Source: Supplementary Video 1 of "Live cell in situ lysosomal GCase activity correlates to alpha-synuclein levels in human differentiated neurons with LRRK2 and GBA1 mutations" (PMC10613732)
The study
The authors adapt a fluorescent substrate assay for glucocerebrosidase (GCase), a lysosomal enzyme encoded by the Parkinson's disease risk gene GBA1, from flow cytometry to live imaging, so that cells need not be detached. They then apply it to neural stem cells and neurons derived from patients and controls.

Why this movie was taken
It belongs to the initial time-course tests of the assay in human neuroblastoma SH-SY5Y cells (called differentiated in the results text). Blue is the nuclear dye Hoechst 33342. Green is the fluorescein channel: the substrate PFB-FDGlu releases fluorescein when GCase cleaves it. Both were added just before the plate went into an Opera Phenix Plus high-content imager (20X water objective). Single field, no printed clock or scale bar. The paper gives one image every 10 min for 2 h, which fits the 13 frames. The file has no descriptive caption; no inhibitor is mentioned for this movie.

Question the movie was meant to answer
Does green fluorescence change over time after the substrate is added, with what time course and where in the cells, and do the number and appearance of the cells change during imaging?

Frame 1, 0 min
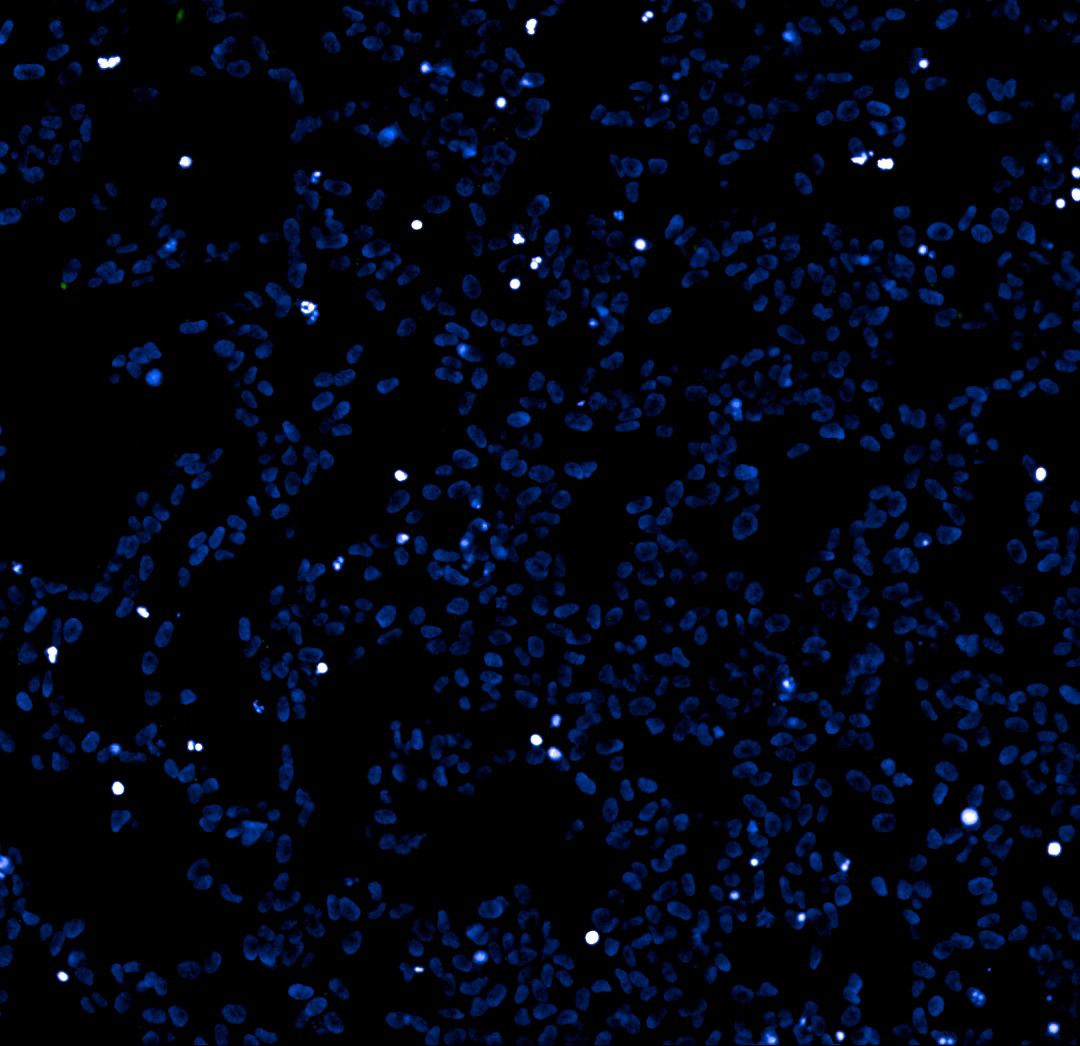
These SH-SY5Y neuroblastoma cells carry GCase in their lysosomes, where the enzyme normally splits glucosylceramide into glucose and ceramide at acidic pH. PFB-FDGlu offers it a substitute: cells take the nearly dark substrate up by pinocytosis and pass it through endosomes to lysosomes [PMC8853444], where it becomes fluorescent as its sugars are clipped off to free fluorescein. The signal therefore reports accumulated product, so its rate of rise, rather than its level at one moment, should reflect activity. That rate also depends on substrate uptake, dye retention and lysosomal pH, since acid dims fluorescein, and any non-lysosomal glucosidase could contribute.

At this first time point the cells have built up almost no product; fluorescein is limited to a few faint specks, one beside a nucleus at the edge of a cell group, which could be early cleavage or pre-existing autofluorescence. Hoechst has already crossed the membranes and bound DNA, showing hundreds of mostly oval, interphase nuclei with darker patches that are probably nucleoli. A few, in the central and lower-right groups, instead have spiky, star-like chromatin, as in early mitosis, so some cells are probably still cycling. The cells grow in crowded clusters and strands around sparsely occupied gaps; their cytoplasm and neurites are unlabelled. Scattered small, intensely stained nuclei, some fragmented, are probably dying or dead cells with condensed chromatin. They are present at the start, so prolonged substrate exposure cannot explain them.

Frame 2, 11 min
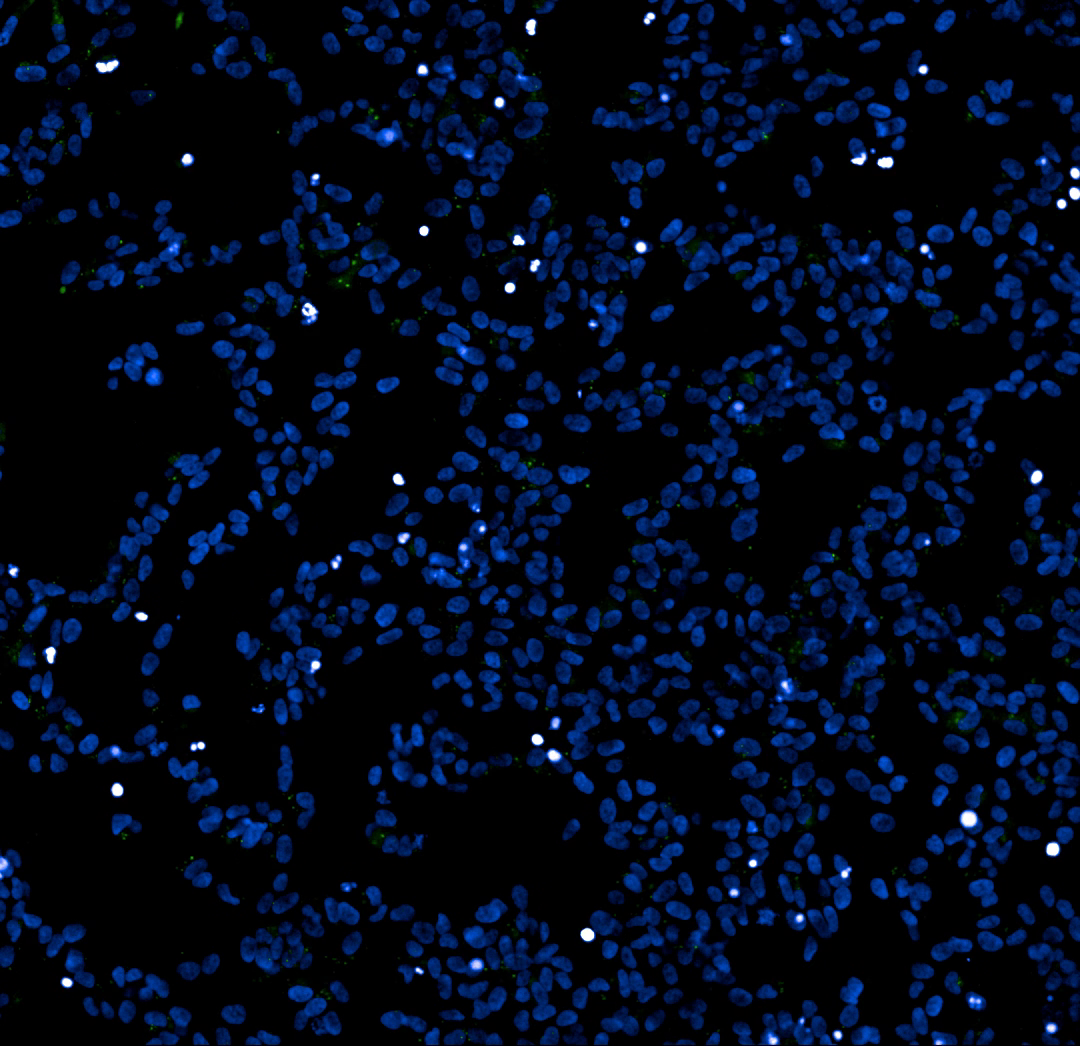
The cells have begun turning over the substrate. Within 11 minutes many of them carry small fluorescein puncta in the cytoplasm beside their nuclei, which themselves stay free of product. Discrete perinuclear spots fit GCase cleaving PFB-FDGlu inside acidic lysosomes, although no lysosomal marker confirms this. Product is uneven: a few cells combine bright puncta with a diffuse cytoplasmic haze, while many neighbours show little or none. This probably reflects differences in uptake, lysosome content or enzyme activity; the haze could be fluorescein escaping into the neutral cytosol, non-lysosomal cleavage or out-of-focus signal. The speck present at 0 min beside a group-edge nucleus persists with little gain, so autofluorescence now looks more likely there.

Hoechst is still loading, as interphase nuclei brighten throughout the field. Previously faint nuclei become easier to detect, which is not evidence of division. Cell groups hold their arrangement, and most condensed nuclei are the same ones, with no obvious wave of death.

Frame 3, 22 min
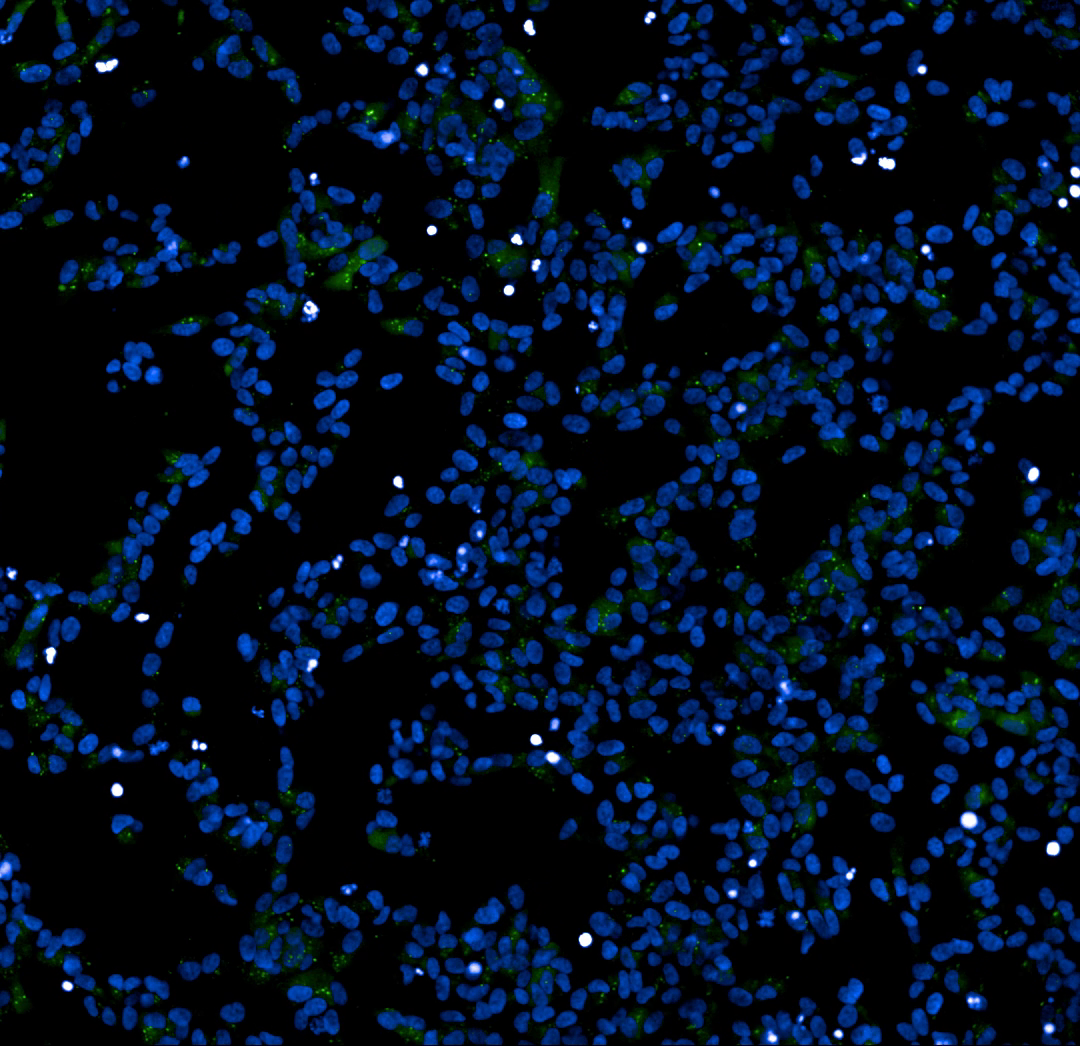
Product is now accumulating across most cell groups, and the gain since 11 min looks larger than in the first interval. A slow start would fit the time needed for substrate to enter cells and reach GCase, and the need to remove two glucoses before fluorescein becomes fully bright.

The cells show more and brighter perinuclear puncta, and many also have a diffuse cytoplasmic signal that outlines cell bodies and some broad processes. The haze grows strongest in cells that already had it, such as the bright cell in the upper-left cluster, whose signal now overlaps its nucleus. Fluorescein probably leaks from acidic lysosomes into the neutral cytosol, where it glows more strongly, and may enter that nucleus; cytosolic glucosidases or out-of-focus signal could also contribute. Neighbours still differ widely.

Interphase nuclei stay in place and gain a little more Hoechst. One condensed nucleus in a gap dims sharply, probably a loose dead cell drifting out of focus. New death is not evident.

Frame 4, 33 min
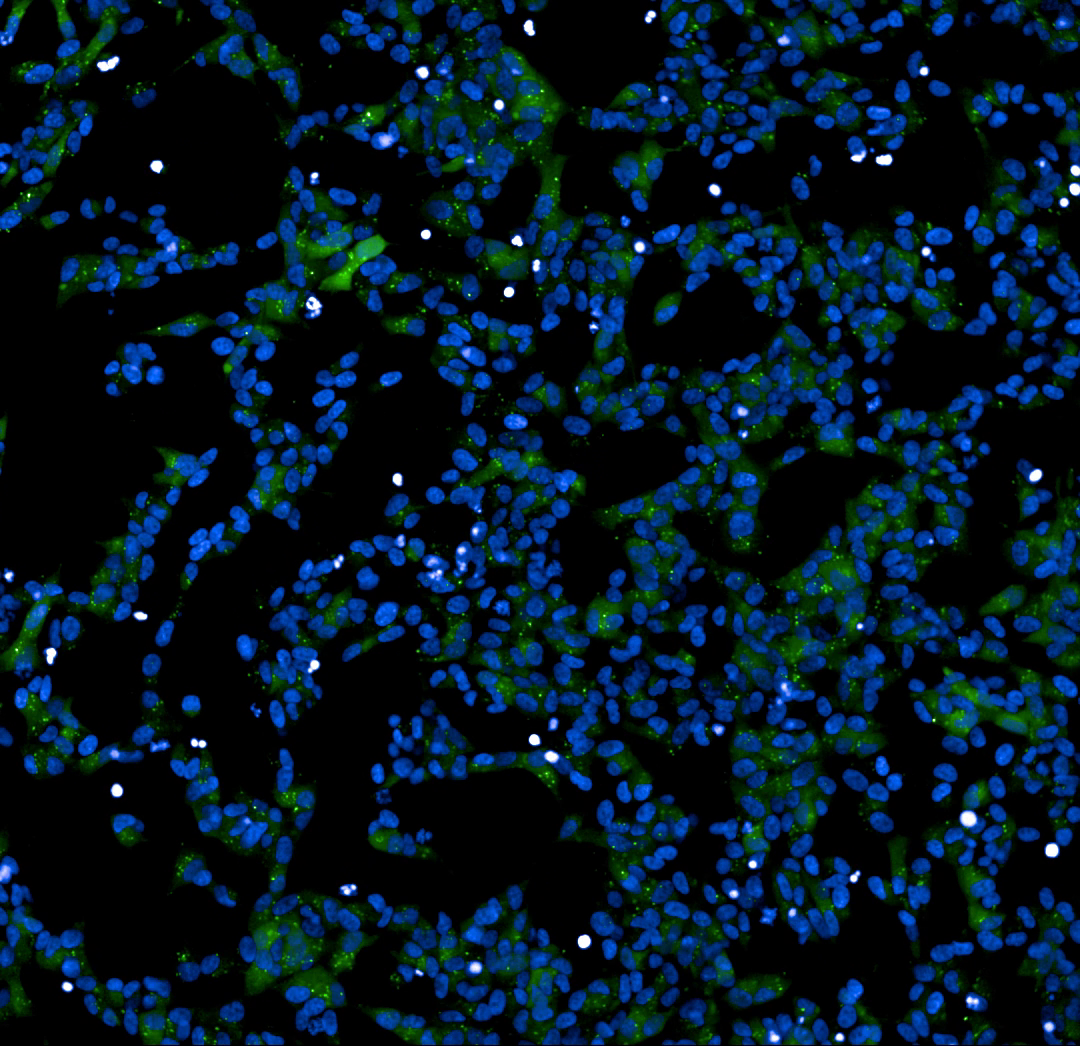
Fluorescein is now building up faster than in either earlier interval, and mainly as diffuse signal filling whole cells rather than as puncta. The haze outlines cell bodies and short, tapered processes across nearly all groups, including cells that showed only spots at 22 min, while perinuclear puncta remain visible within it. This fits lysosomal product escaping into the neutral cytosol, where it fluoresces more strongly, as substrate loading and two-step cleavage catch up. Direct cytosolic cleavage, for instance by GBA2, would look similar without an inhibitor. Total signal is therefore a less pure lysosomal readout than the puncta.

The bright cell in the upper-left cluster stays spread, and its nuclear region now glows like its cytoplasm, supporting free dye entering the nucleus. A small nearby cluster still makes little product.

The gaps stay dark, so released dye is not visibly accumulating there. Interphase nuclei hold position; a loose condensed nucleus in the upper-left gap shifts and brightens, probably moving back into focus rather than newly dying.

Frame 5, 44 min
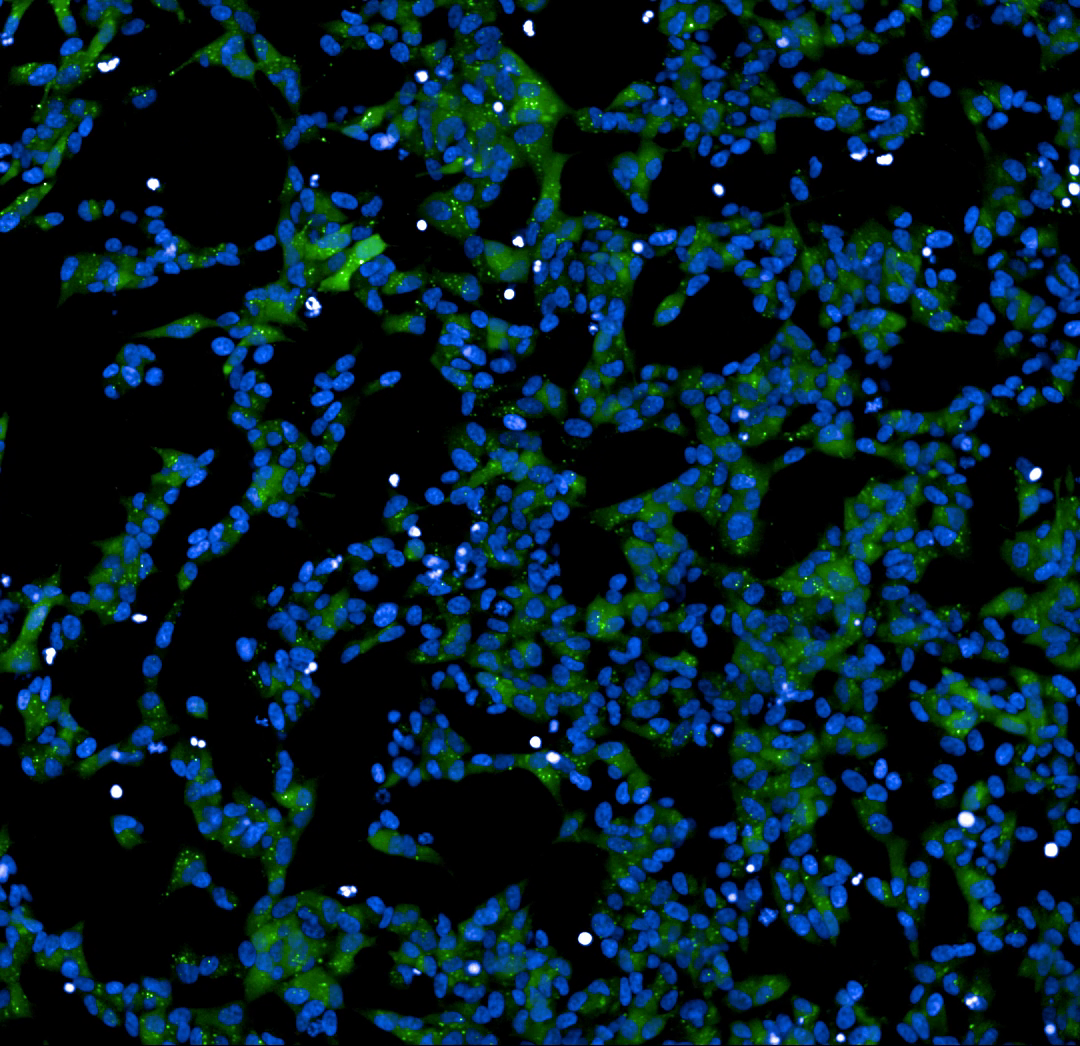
Product keeps accumulating across nearly all cell groups, with no sign yet of a plateau in the population, although the step is smaller than the one at 33 min. Low-signal cells are catching up: the small cluster that lagged at 33 min now has a faint haze and a few puncta, so it can process substrate, only more slowly. The bright cell in the upper-left cluster gains proportionally less, about a fifth, while mean cytoplasmic signal across the field rises by nearly a half. Its cytoplasm is still below the display ceiling, so it may be approaching a balance between production and dye loss.

Fluorescein now fills thin processes at the edges of several groups, some of them dotted with puncta. Mobile dye spreading through cytoplasm would reveal existing neurites this way, so their appearance need not mean outgrowth. Perinuclear puncta persist within the haze, consistent with continued lysosomal cleavage, though stored product would look the same.

Interphase nuclei stay in place. The loose condensed nucleus in the upper-left gap drifts again, supporting a detached dead cell. A small condensed nucleus near the centre-left also shifts and brightens; it was already intensely stained at the start, so it is another loose dead cell moving or refocusing rather than new condensation. Widespread death is not evident.

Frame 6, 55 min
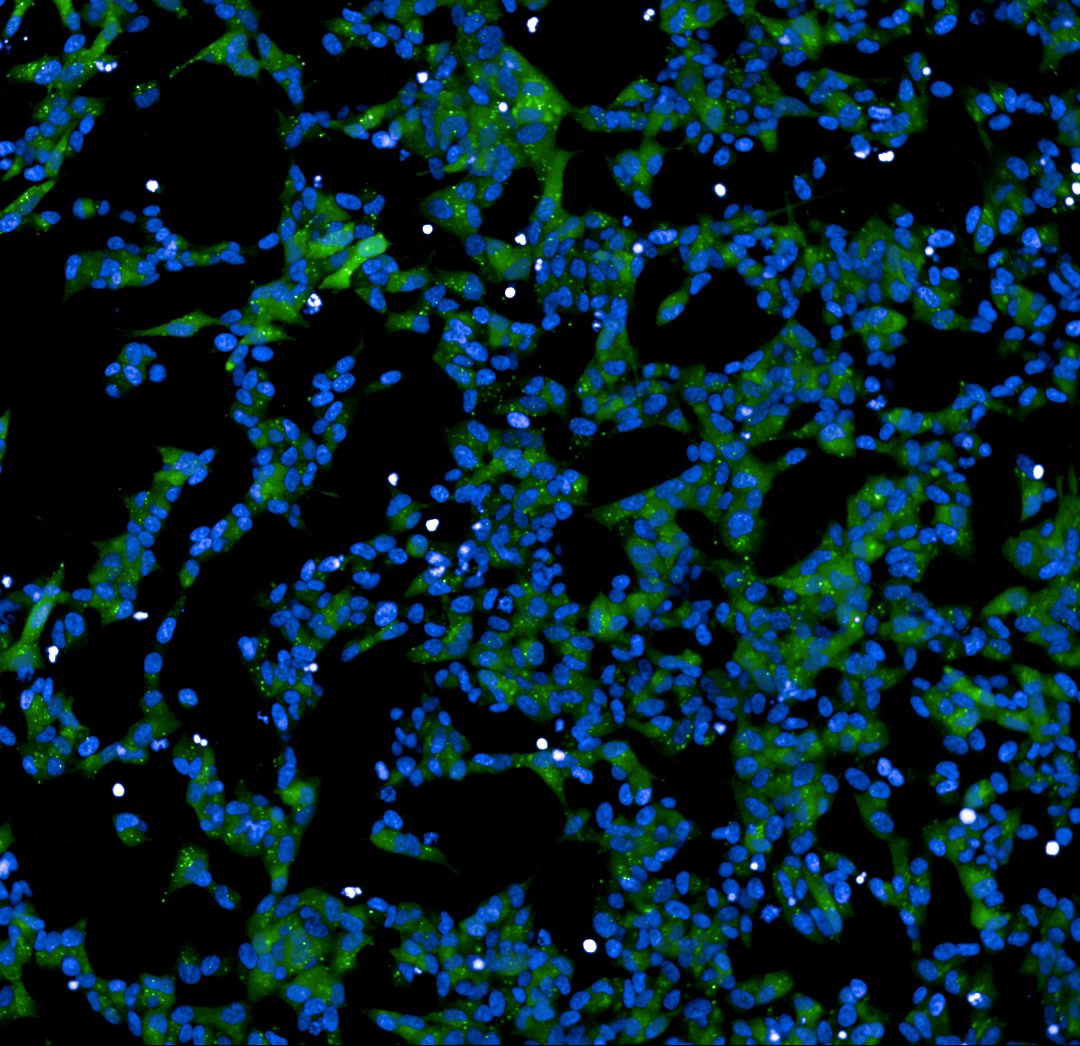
The cells keep converting substrate, but the gain over this interval is modest and mostly diffuse. It is about half the step at 33 min, so accumulation may be easing, although brightness alone cannot separate slower cleavage from dye loss. The haze deepens in many cells that were already filled, while weaker cells still catch up: flat cytoplasm at the edge of a central group now shows more distinct puncta, with little haze around them. This suggests some cells still hold product in vesicles before leakage dominates, in line with the puncta-then-haze sequence seen earlier.

Fine processes crossing gaps become easier to see as dye fills them, and the gaps themselves stay dark. The bright upper-left cell barely changes.

The attached nuclei keep their arrangement. The condensed nucleus near the centre-left that moved at 44 min shifts again into the neighbouring gap and looks larger, as a loose dead cell would. At least six nuclei, spread over several groups, have chromatin drawn into spiky rosettes, rings or short bars, as in prometaphase or metaphase. These figures have been recognisable since about 11 min, and none has divided, so some cells are probably in mitosis and moving through it slowly.

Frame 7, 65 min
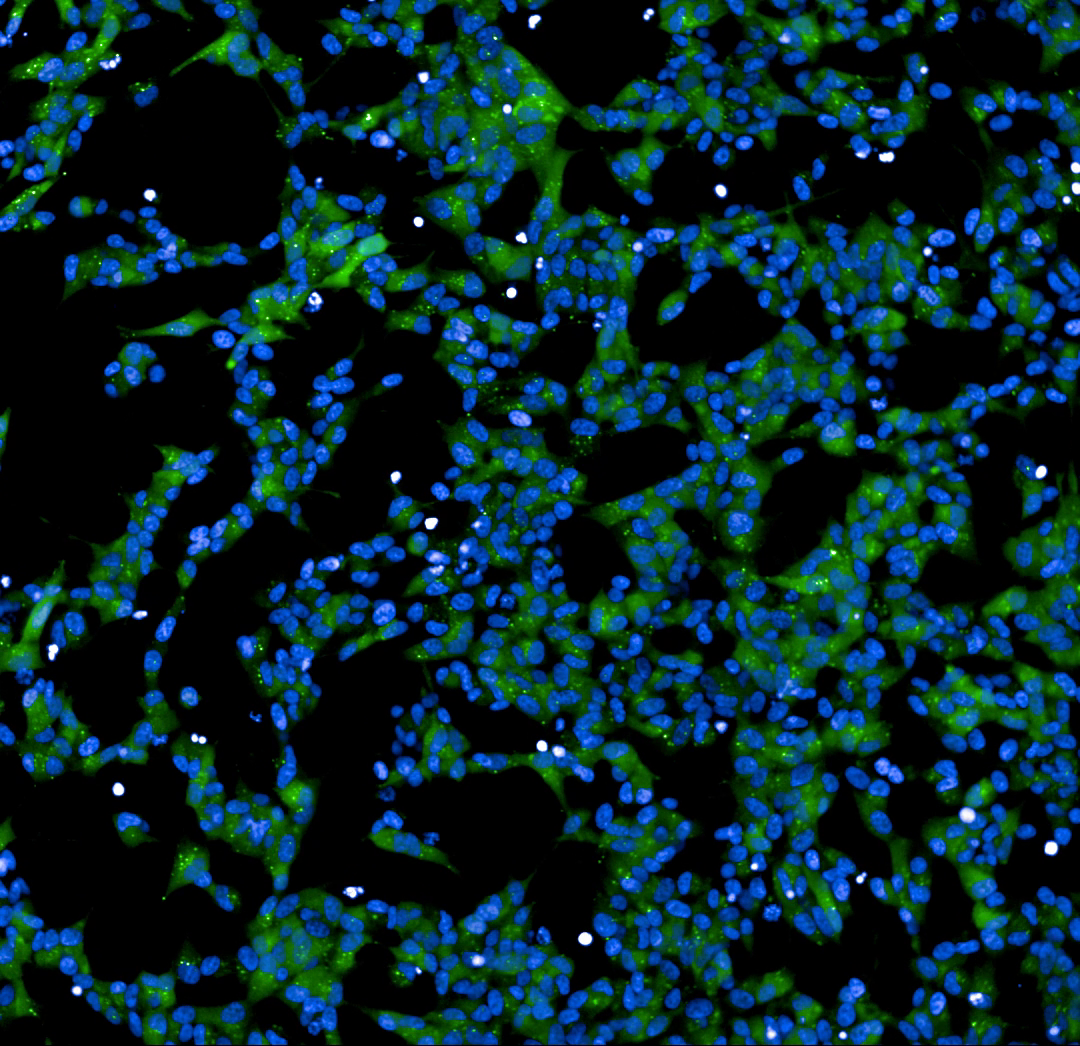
The cells are still converting substrate past the first hour, with a gain about as modest as in the previous interval. Accumulation is therefore continuing at a gentler pace than around 33 min, with no clear plateau. If the substrate is still plentiful, slower net gain could mean that dye loss is starting to offset production.

Both pools of product grow in places. The haze deepens slightly in most groups, and puncta stand out more in the thin, weakly filled cytoplasm beside the central groups. These cells still hold much of their visible product in vesicles, probably lysosomes, so leakage has not overtaken retention everywhere. Sharper focus could add to the effect. Fine processes extending into gaps fill further, while the gaps stay dark.

Attached nuclei keep their arrangement. Several loose condensed nuclei drift, and a bright one beside a left-central group dims, probably by moving partly out of focus. The rosette in the central group, present since the start, has still not divided, nor have the other rosettes and bars. In human cells mitosis normally takes less than an hour [PMC10620154], so these cells look delayed. Hoechst binding, excitation light or an earlier block could cause that, and nothing here separates them.

